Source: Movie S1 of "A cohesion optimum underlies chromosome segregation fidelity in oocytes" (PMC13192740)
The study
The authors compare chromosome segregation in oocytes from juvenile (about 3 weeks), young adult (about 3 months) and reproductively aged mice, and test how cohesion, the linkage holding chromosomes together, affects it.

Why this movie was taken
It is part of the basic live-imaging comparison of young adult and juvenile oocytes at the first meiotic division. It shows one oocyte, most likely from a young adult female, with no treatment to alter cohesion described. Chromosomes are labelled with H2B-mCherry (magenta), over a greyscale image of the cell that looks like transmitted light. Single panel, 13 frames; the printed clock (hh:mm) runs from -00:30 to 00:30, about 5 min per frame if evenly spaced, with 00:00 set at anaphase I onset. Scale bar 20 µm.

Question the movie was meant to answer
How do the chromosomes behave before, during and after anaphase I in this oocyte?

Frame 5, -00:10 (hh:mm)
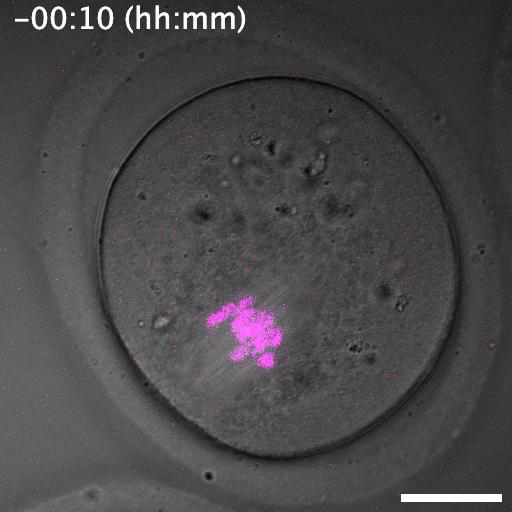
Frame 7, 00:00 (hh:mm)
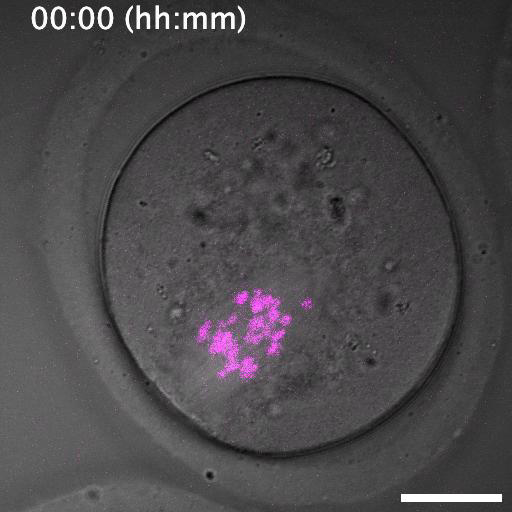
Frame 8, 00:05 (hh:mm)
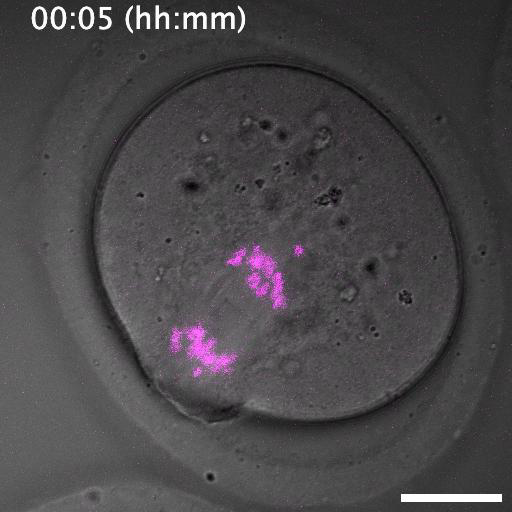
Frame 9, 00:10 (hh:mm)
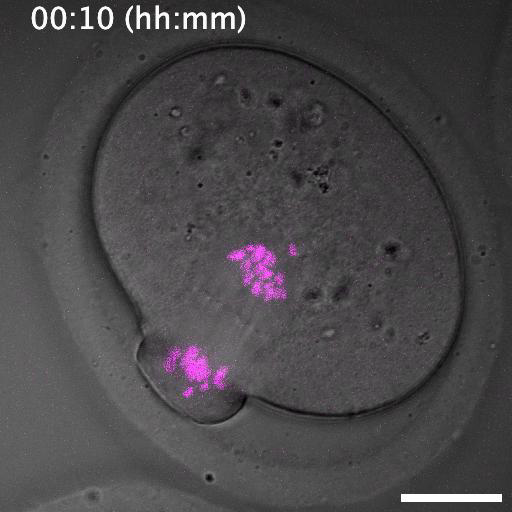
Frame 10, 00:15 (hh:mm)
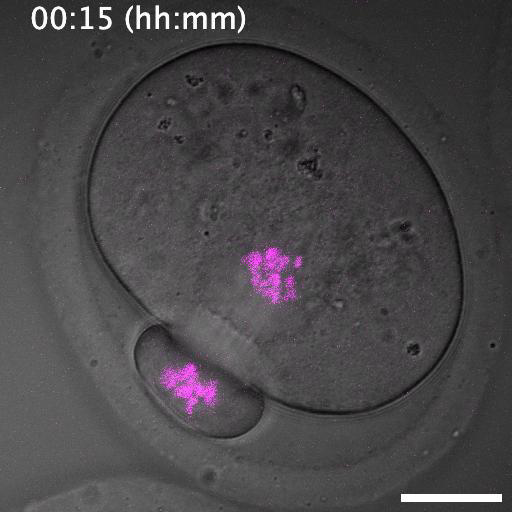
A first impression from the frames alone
One small chromosome body leaves before the main split and stays several µm ahead of the egg set. Seen: at -00:05, while the bivalents still form one connected mass, a small H2B body sits just off the egg-facing side. A body in line with it lies about 4 µm ahead of the egg set at 00:00 and about 5 µm ahead at 00:05. It is still separate at 00:10 and almost back at 00:15. Established: homologues normally part together when separase is released, and sisters should stay paired through anaphase I. Inference: this could be a precociously released homologue from a weakly linked bivalent, a univalent, or a single chromatid that lost centromeric cohesion. At 00:05-00:10 a similar body leads the polar-body set, which favours a pair of partner homologues. Identity across 5-min gaps is not proven. It is the only candidate for a cohesion irregularity in an otherwise clean division.

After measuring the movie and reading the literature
One chromosome sets off before the rest
In one young adult mouse egg cell, a small chromosome stands apart in the frame before the others separate, runs minutes ahead of them towards its pole and waits there; why it goes first is untested.

What cannot be tested comes first. Whether the early body is two sisters or one, and whether weak cohesion released it, would need kinetochore labels, the z-stack, faster sampling and a spread of this egg. The file offers none. Everything below is one young adult oocyte, with one juvenile for contrast.

In anaphase I, separase cuts arm cohesin and twenty bivalents part nearly together. Here one chromosome does not keep time. At -00:05 an H2B body of about 4 µm² lies 1 µm beyond the egg-facing edge of the mass. A body of the same size is 2.8 and 4.0 µm clear at 00:00 and 00:05, and 0.9 µm clear at 00:15. No such object appears away from the chromosomes in 26 frames of both movies. A faint link at -00:05 is not excluded, and whether its site was empty before depends on alignment.

It reaches 17 µm along the spindle by 00:05 and stays, while the next body moves from 7.6 to 15.7 µm: a head start of about 5-10 minutes. Its signal is 0.92 of the other isolated bodies' mean and about half an isolated bivalent. The polar-body set has its own front body at a similar lateral position in three of three frames, where 8-23% of that set would match as closely. This suggests a pair of partners, but the partner is hidden at -00:05 and its lead is smaller.

The likeliest reading is ordinary staggered release at the start of anaphase; by the authors' definition onset may be -00:05. The main rival is a chromosome already displaced from the plate. Fig. S1E plots misaligned chromosomes in roughly a quarter of 72 adult metaphase I oocytes, and Fig. S1F shows a detached egg-side body before anaphase in a juvenile. Against it, no discrete body is seen in frames 1-5 and the signal is not that of a whole bivalent. A lasting univalent is unlikely: none in 113 adult spreads. A single chromatid is disfavoured only by signal.

The juvenile movie shows no early leader (0 of 1), but juvenile stills show outlying bodies, so no age difference can be claimed.

The paper shows the speck unlabelled in Fig. 1A and does not discuss leaders. The nearest opened work, PMC4507009, tracks early bivalent separation into oscillating univalents in aged oocytes, a different event. What remains new is a single example. 'Cohesion irregularity' is not shown.

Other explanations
1. A misaligned or displaced chromosome, off the plate for a non-cohesion reason just before anaphase, giving it a head start: about 18%. For: Fig. S1E bar reads about 25% of 72 adult metaphase I oocytes with misaligned chromosomes; Fig. S1F shows such a body in a juvenile. Against: no discrete body in frames 1-5; signal of one homologue, not a whole bivalent; opposite leader.

2. Precocious release of an unusually weakly linked bivalent: about 10%. Not separable from ordinary asynchrony at 5 min; no cohesin or chiasma label.

3. Single chromatid: about 4%. For: compact (2.0 by 2.8 µm or less). Against: signal. But projection overlap lowers the reference, so a chromatid of a large chromosome is not excluded.

4. Pre-existing univalent: about 3%. Against: no isolated body earlier, no oscillation seen, 0 of 113 adult spreads.

5. Different chromosomes at -00:05 and 00:00, or a faint link at -00:05: about 5%. The leader from 00:00 to 00:15 stands either way.

6. Debris or noise: under 1%.

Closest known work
Nearest opened: PMC4507009 (keyword passages), kinetochore tracking through meiosis I in 167 young and 275 aged mouse oocytes. Same: individual bivalents parting before the rest. Differs: hyperstretching into oscillating univalents in metaphase, linked to age and absent in young; here parting is one frame before anaphase, without oscillation, in a young adult. Left as new: one example of a 5-10 min leader in a normal division, with no rate.

PMC13192740 (source, opened): cohesion, lagging and misalignment; leaders not scored.

PMC12618256 (keyword passages): induced REC8 loss causes premature separation; this oocyte has no such treatment.

PMC11423871 (keyword passages): metaphase II chromosome spacing; no leaders.

PMC10329006, PMC5957430, PMC7529252 (search openings only): worm and fly meiosis; not opened in full.

Staggered bivalent separation is classical cytology (established knowledge, not tested here). Ten searches found no paper measuring leaders in normal young mouse oocytes; that is a limited search.

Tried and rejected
Noise or debris: rejected by a scan of 26 frames. Empty site before frame 6 as proof of sudden detachment: weakened, depends on registration. Counting chromosomes by watershed: 8-19 objects, so ploidy cannot be scored. Absolute size: reference biased by overlap; a homologue is favoured, not proven. Partner by lateral match: suggestive, not proven. Age difference: cannot be tested, 1 oocyte each, and stills from juveniles show outlying bodies. Movie identity: settled as young adult Movie S1 by Fig. 1A.

